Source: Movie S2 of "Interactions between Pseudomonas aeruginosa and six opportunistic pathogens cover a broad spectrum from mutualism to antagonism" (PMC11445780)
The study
The authors grow the bacterium Pseudomonas aeruginosa alone or together with one of six other opportunistic human pathogens on agarose pads, and follow colonies from a few cells to microcolonies by time-lapse microscopy. They measure colony area, shape and growth direction, and look by eye for other changes in growth.

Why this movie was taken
It is the representative co-culture of P. aeruginosa PAO1 with Burkholderia cenocepacia H111, mixed 1:1 from exponential-phase cultures and placed at low density on a 1.3% agarose pad with reduced-strength tryptic soy broth, at 37°C. P. aeruginosa makes GFP constitutively (green); B. cenocepacia is untagged and seen only in phase contrast (grey). Single panel: phase contrast overlaid with the green channel, 60x oil objective, after drift correction. One frame every 5 min for about 10 h; the clock at top left reads 00:00:00 to 09:55:00 (h:min:s). Scale bar 10 µm.

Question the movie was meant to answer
How do colonies of each species grow, and what form do they take, when the two share a pad?

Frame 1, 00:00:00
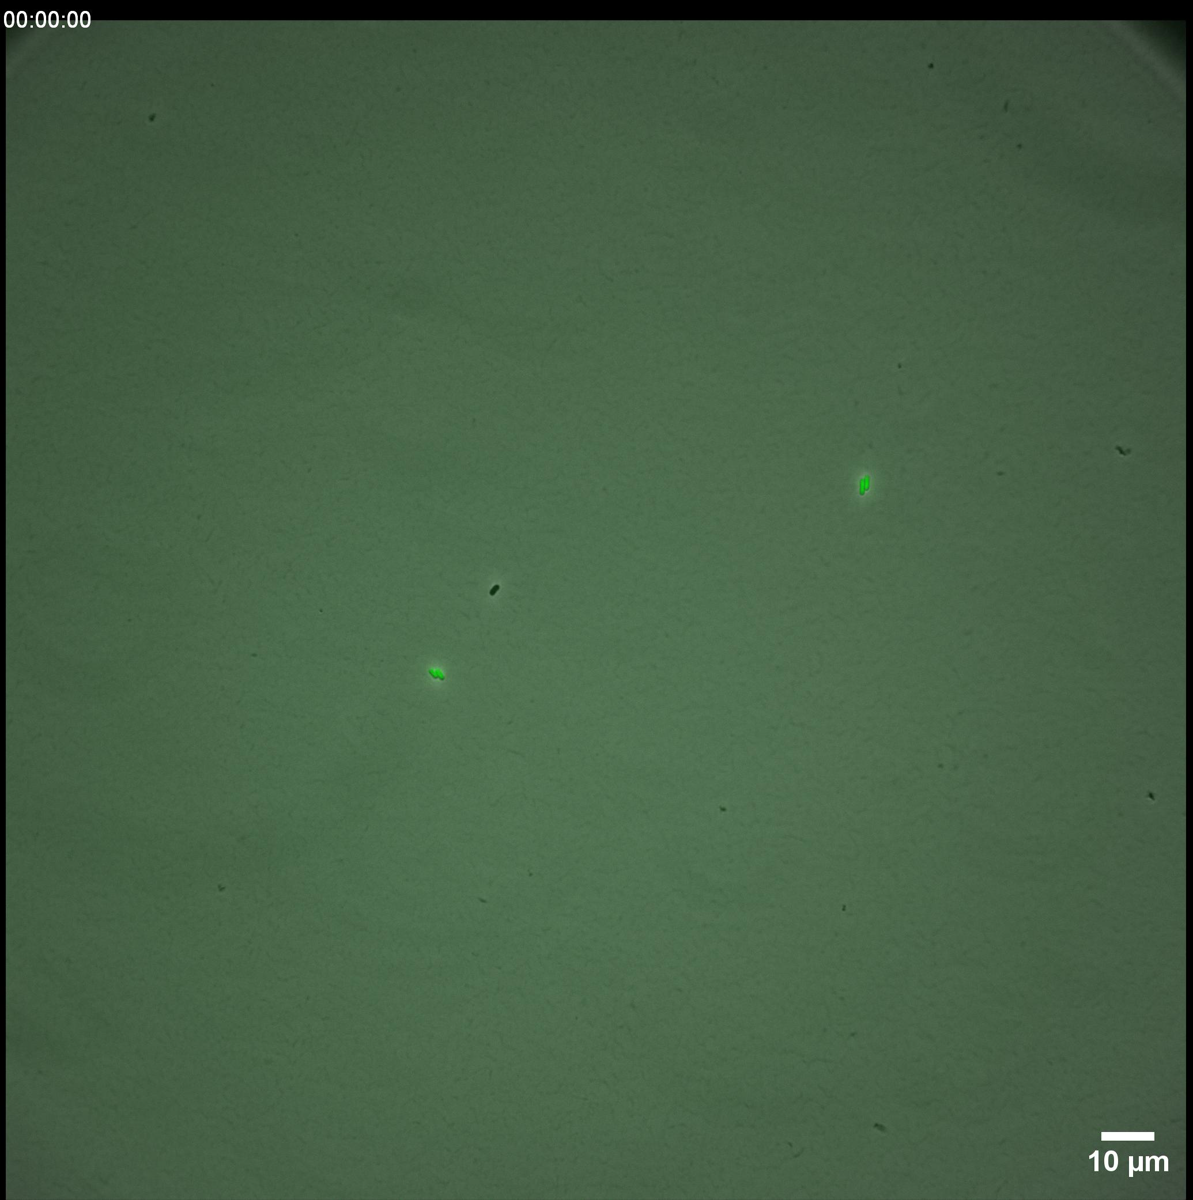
Two rod-shaped Gram-negative opportunists that can infect the same cystic fibrosis lung are starting to share one nutrient surface. Each rod elongates and splits at mid-cell. Because the agarose holds daughters against the glass, division turns a founder into a clonal, initially single-layered microcolony, whose form depends on how cells push, adhere and move. *P. aeruginosa* also has a polar flagellum and type IV pili, which in other work drive twitching across surfaces. Both species release diffusible products, including quorum signals, siderophores and toxins, and can injure neighbours on contact through secretion systems. The experiment asks whether sharing the pad changes either species' growth, colony shape or direction of spread.

For now the populations are founders, too sparse to touch. *P. aeruginosa*, identified by constitutive GFP, is present as two separate pairs of short rods lying side by side, probably recent sisters that have slid alongside each other. The one clear *B. cenocepacia* candidate is an unlabelled, phase-dark rod about 2 µm long, roughly 20 µm from the nearer pair and 70 µm from the other. Smaller dark specks cannot be called cells until they grow. At these distances only diffusible molecules could link the species, and so few cells probably make little. A single frame cannot show whether growth has resumed after plating.

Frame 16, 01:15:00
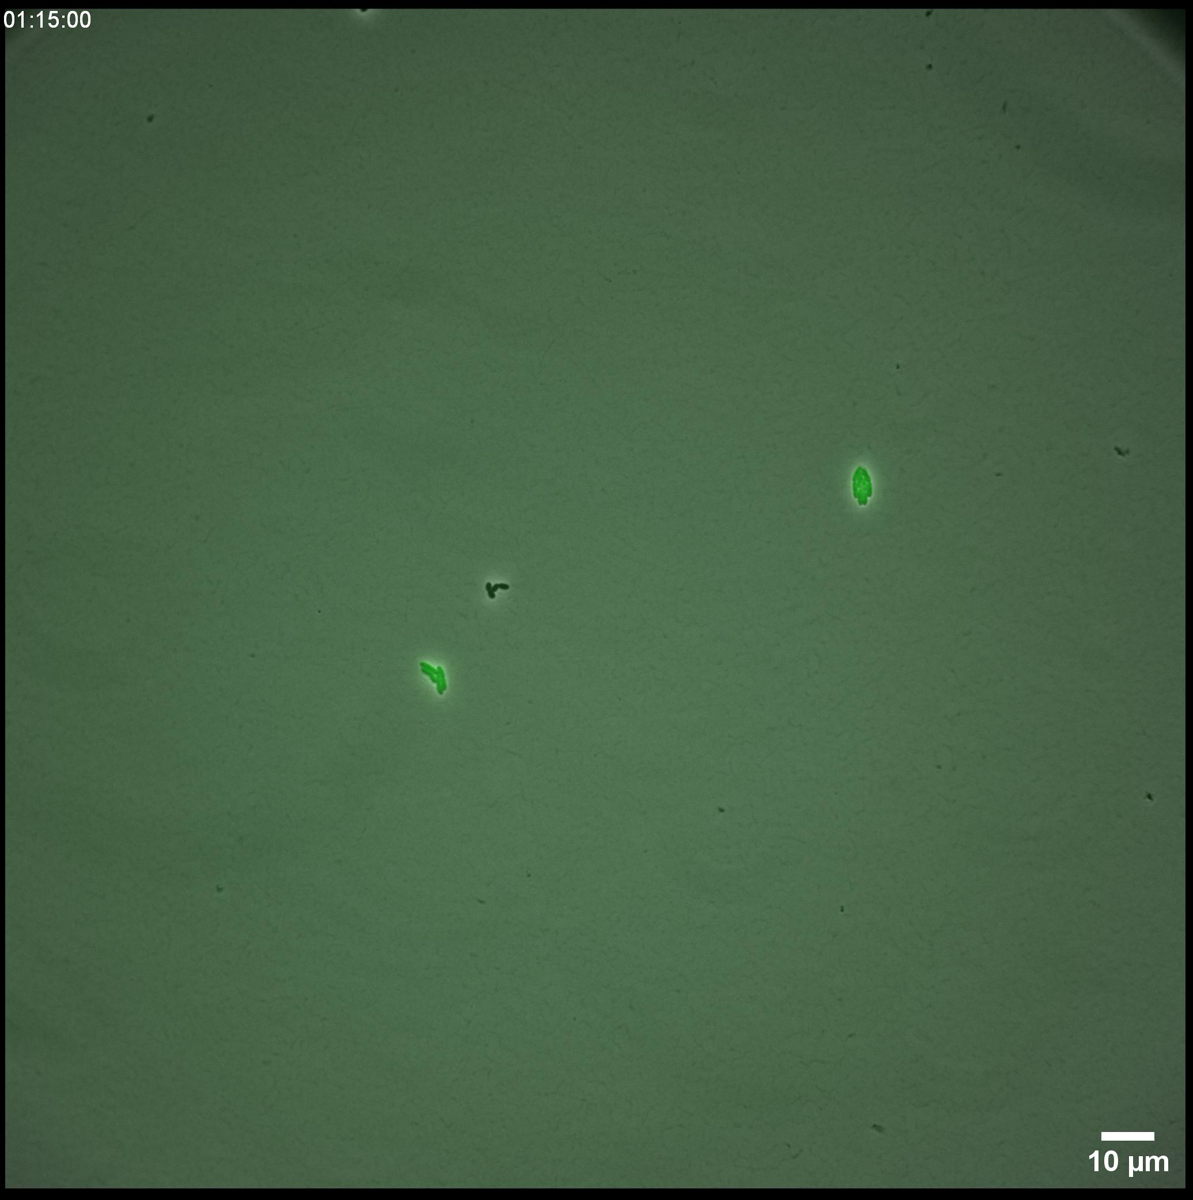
Both species have resumed growth, and their daughters already arrange themselves differently. Each *P. aeruginosa* pair has become a small clonal cluster. Both cover a little over three times their starting area, somewhat under two doublings in 75 min. In the more distant cluster the rods have probably slid past their sisters after division, because they lie parallel in a compact spindle; the nearer cluster is looser and splayed. Neither cluster leaves its founding site, so elongation and pushing explain this spread without twitching.

The *B. cenocepacia* rod lengthened, bent by about 35 to 45 min, and is now a branched group of about four short rods touching near their poles. It gained only about 2.5-fold in area, so it started somewhat more slowly. Growing daughters probably pivoted at the division site while their poles stayed attached or pinned, as polar adhesion drives daughter rearrangement in *E. coli* and *P. aeruginosa* microcolonies (PMC5856753).

About 15 µm still separates the nearest clusters, and no growth effect is evident. An unlabelled cell is just coming into view at the field's edge. The other dark specks have not grown, so they are probably debris or inactive cells.

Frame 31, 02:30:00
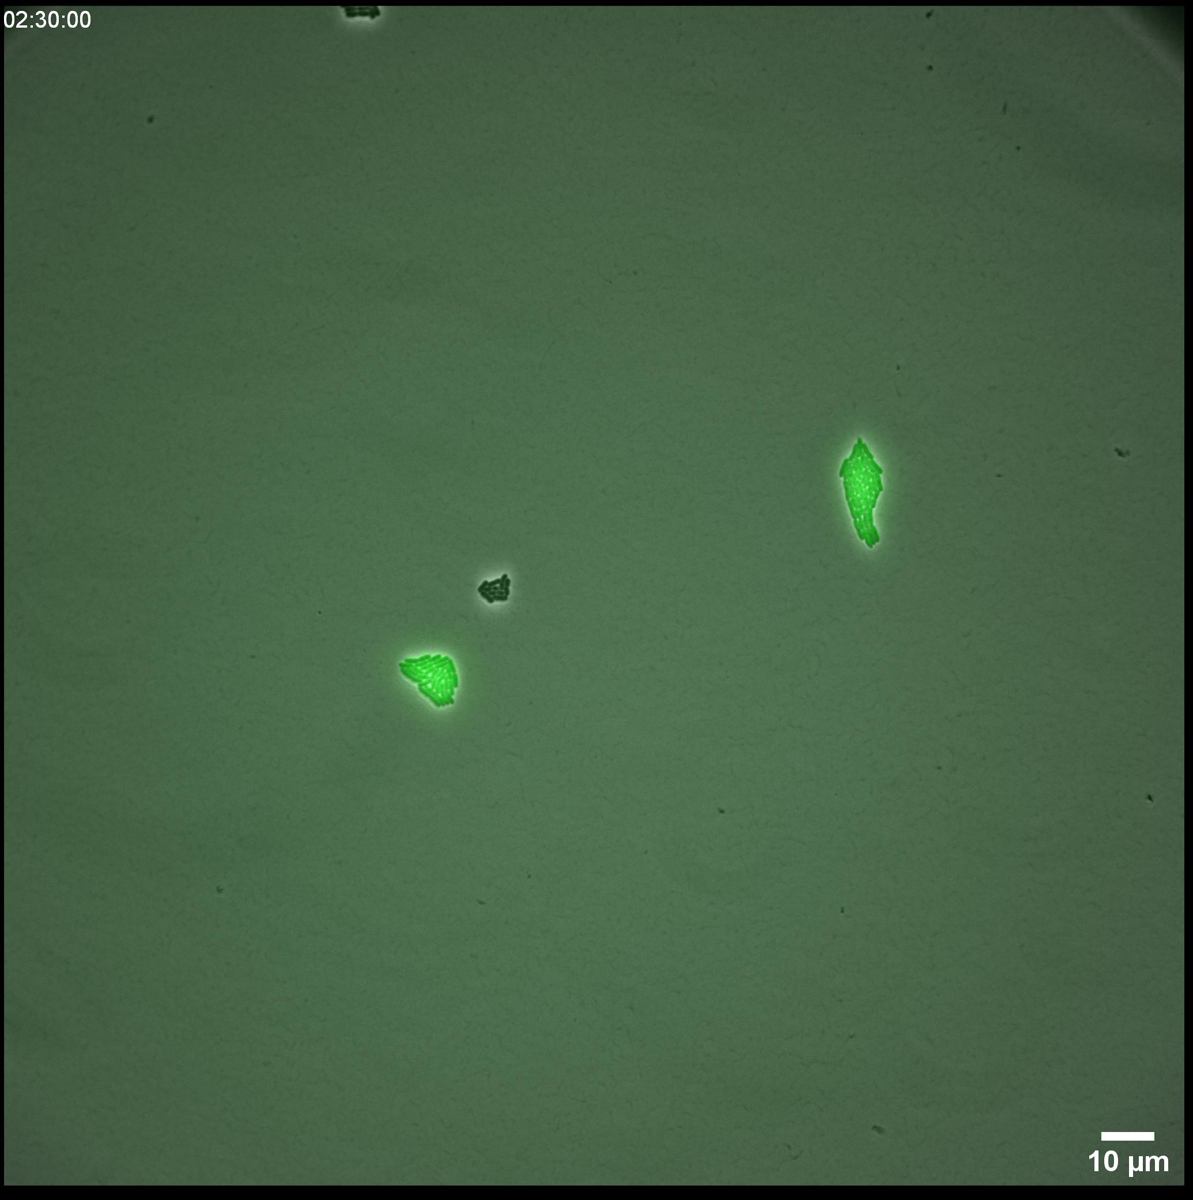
Both species keep dividing, *P. aeruginosa* the faster, and lineage geometry still shapes the colonies. Both *P. aeruginosa* colonies cover slightly over five times their area at 01:15, a doubling about every 31 min. The distant one lengthened from about 7 to 21 µm because its aligned rods push mainly along their shared axis. The nearer colony began as two angled groups; by about 02:20 their growth had filled the notch, making a wedge with mixed cell orientations. Neither sends out scouts, so pushing still suffices to explain the spread.

*B. cenocepacia* folded from its branched group into a compact patch by 01:30 and then grew as a rounded mosaic, about threefold overall, a doubling every 45 min or so. Its shorter rods probably buckle and pack more readily, perhaps helped by adhesion between cells. It therefore lags before the species touch, although a diffusible influence cannot be excluded.

The unlabelled cell at the field's edge has grown into a cluster, probably a second *B. cenocepacia* colony. The nearest species are still about 13 µm apart, with no evident turning.

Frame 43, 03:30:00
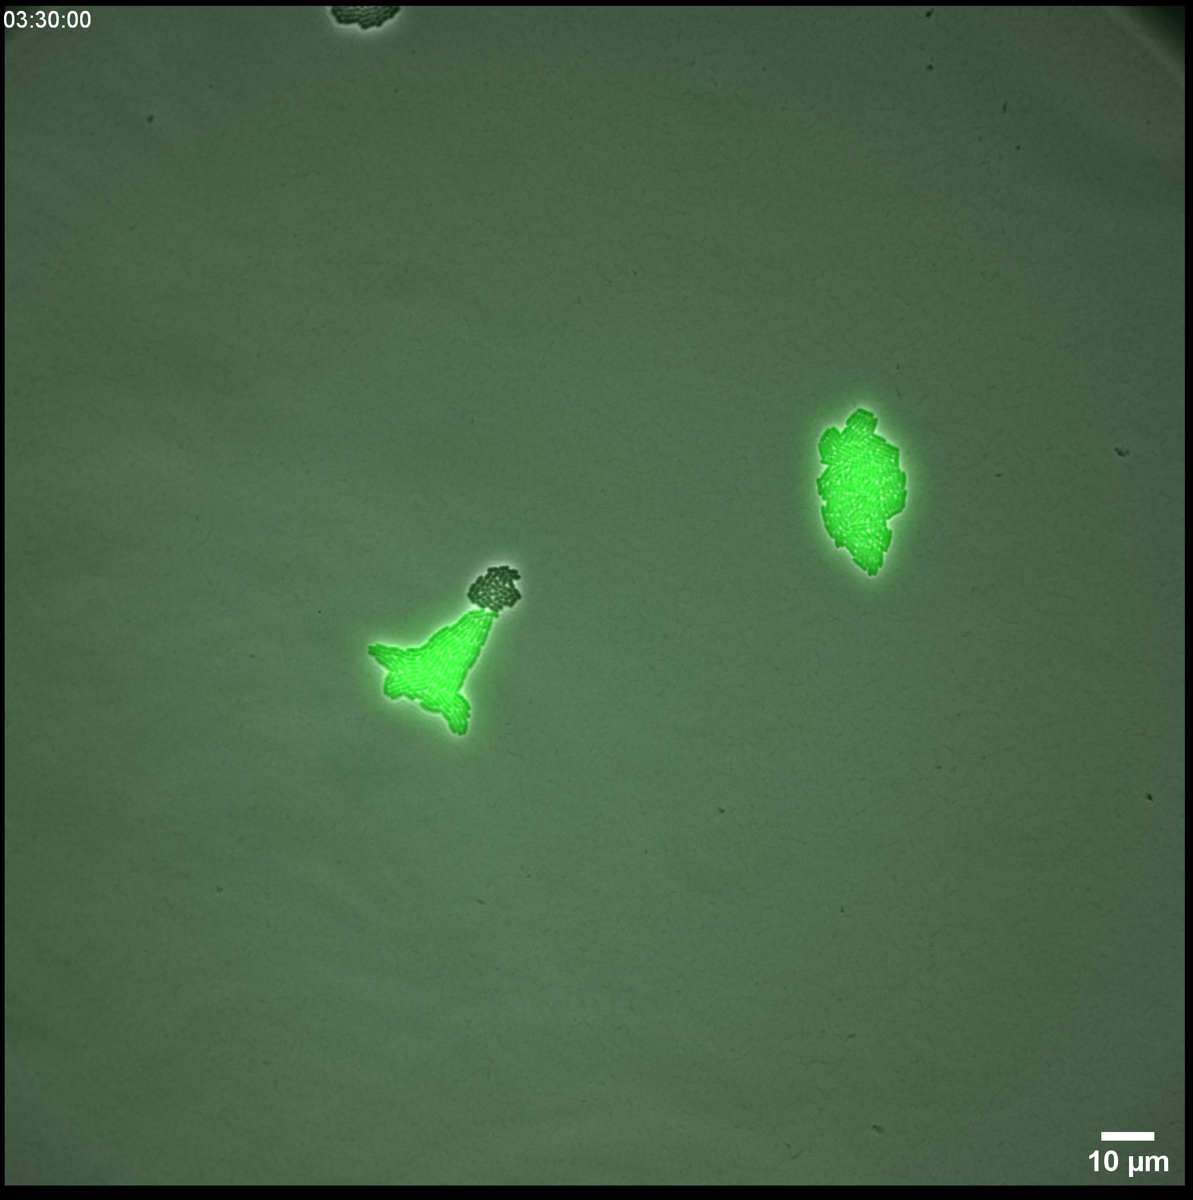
The nearer *P. aeruginosa* colony now spreads unevenly, and its longest arm has reached *B. cenocepacia*. Three arms grew from the wedge, but the one facing the other species advanced about 12 µm, roughly twice as far as the others. It sped up after about 03:00 and made contact between 03:20 and 03:30. Rods aligned along this arm would add their elongation at its tip, so exponential growth could explain the acceleration. The bias might be a response to something diffusing from *B. cenocepacia*, perhaps aided by pili, but inherited cell alignment could also produce it. One colony cannot separate these, although the arm stays continuous, without scouts.

The distant *P. aeruginosa* colony, with no close neighbour, grew about 3.5-fold and broadened, probably as its aligned rods buckled. *B. cenocepacia* also grew nearly threefold, stayed rounded and held its place. Contact now makes injection of secretion-system toxins possible, but no lysis is visible.

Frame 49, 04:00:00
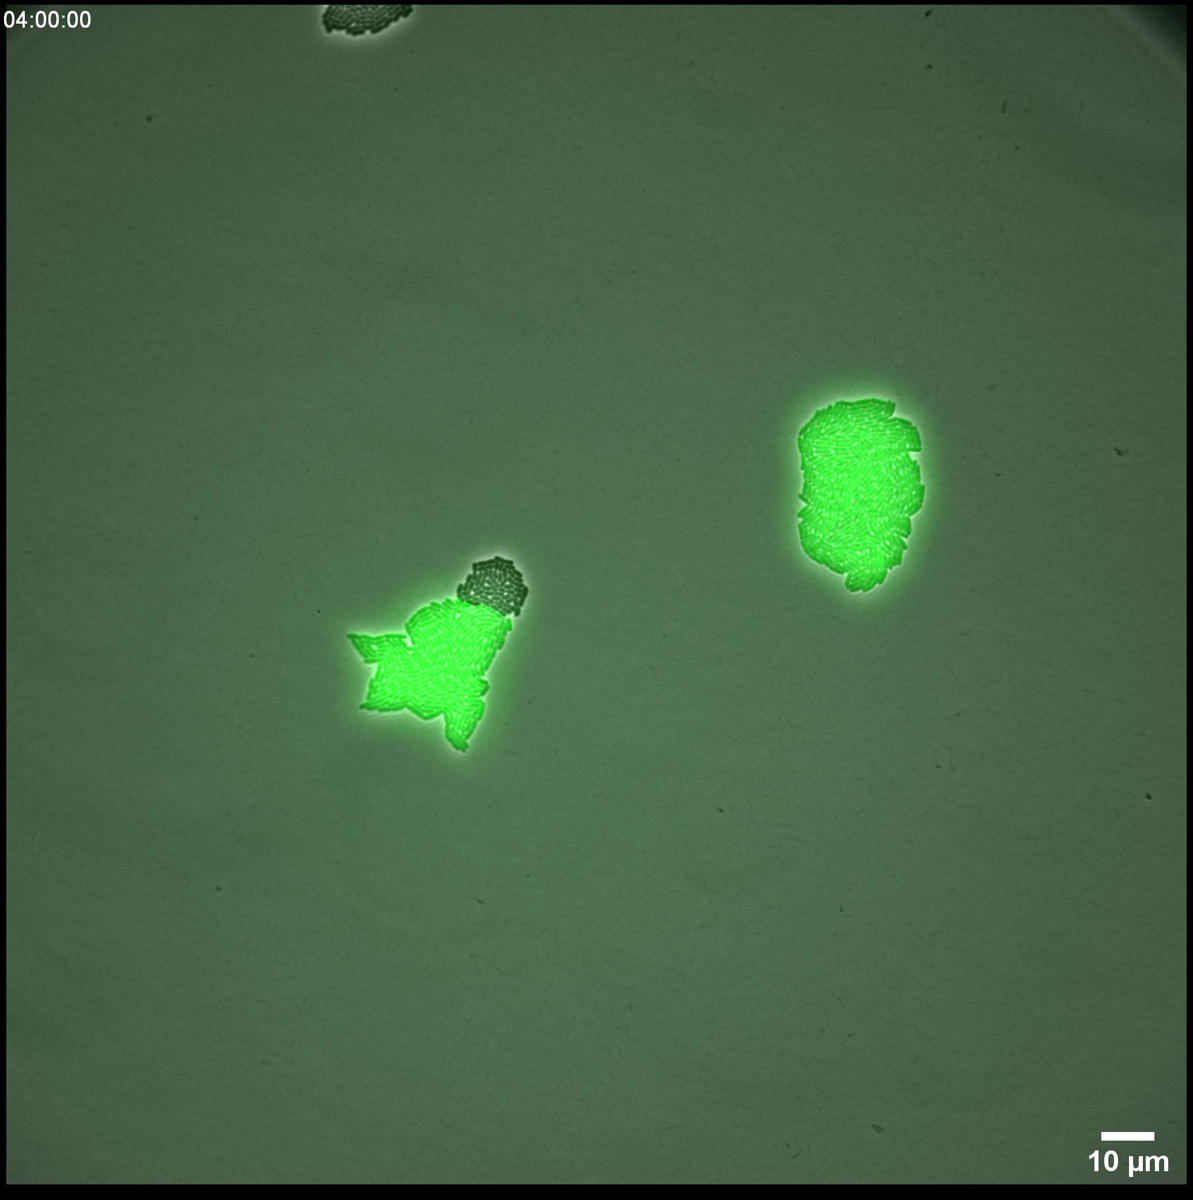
The *P. aeruginosa* arm has stopped advancing at the neighbour and is widening against it. Its tip, about 3 µm across at first touch, became a front roughly 10 µm wide, while from about 03:45 its flank bulged outward and filled part of the space beside the arm. Growing rods that met resistance ahead probably buckled and slid sideways. The unobstructed distant colony also lost its spindle shape as it broadened, so crowding alone can cause part of this widening.

*B. cenocepacia* held its position and filled the gaps in its packing, but flattened where it meets the front and expanded mostly along its free edge. Its grip on the surface probably resists the push. The boundary stays sharp, with no mixing or lysis.

Both *P. aeruginosa* colonies grew nearly twofold in 30 min and *B. cenocepacia* about 1.6- to 1.7-fold, so early contact has not visibly arrested either species.

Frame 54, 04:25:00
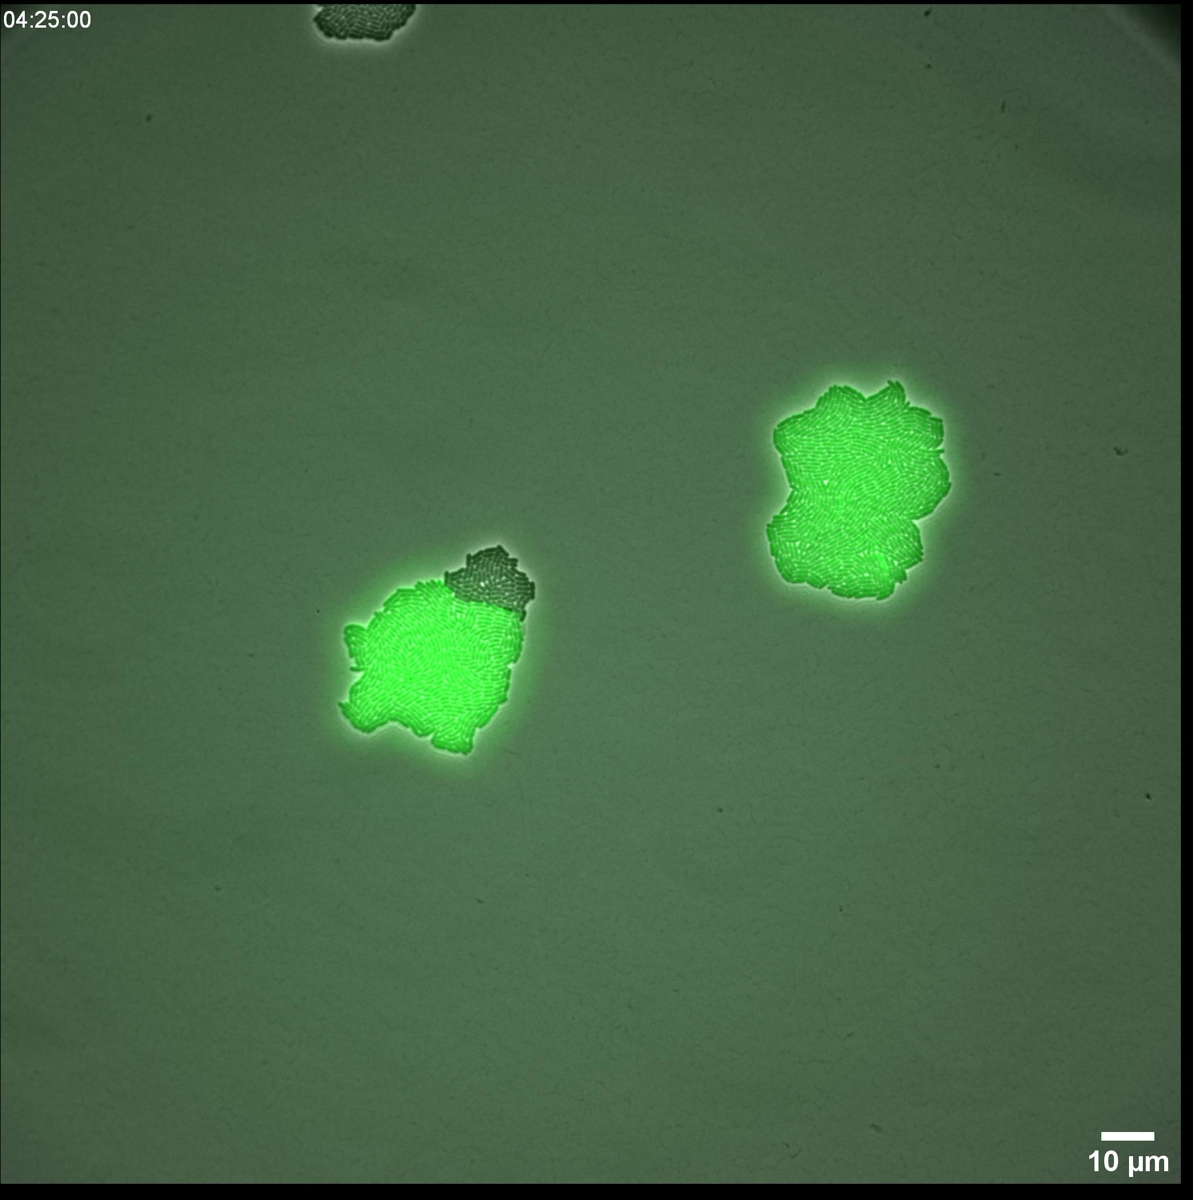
The nearer *P. aeruginosa* colony is now filling itself in rather than reaching outward. Its remaining arms barely advanced, while cells between them closed most of the notches by about 04:15, turning a star into a blunt, nearly continuous mass. Rods growing inside a crowded sheet probably buckle and turn into whatever space resists least. The distant colony, free of contact, also grew mostly sideways, from about 26 to 36 µm wide but only from 38 to 42 µm long, so rounding up needs no neighbour.

*P. aeruginosa* widened its front against *B. cenocepacia* from about 10 to 16 µm, yet pushed it back by only a micron or so. The rounded neighbour has become a wedge-shaped cap, flattened along the contact and spreading at its ends. It still enlarged nearly 1.4-fold, against about 1.45-fold for the touching *P. aeruginosa* colony and 1.5-fold for the untouched one. It has lagged *P. aeruginosa* since before contact, so touching has not clearly widened the gap.

Both species began to slow together from about 04:15, including the untouched *P. aeruginosa* colony, which suggests that a shared supply of oxygen or nutrients is starting to run short. The boundary stays sharp and no lysis is visible.

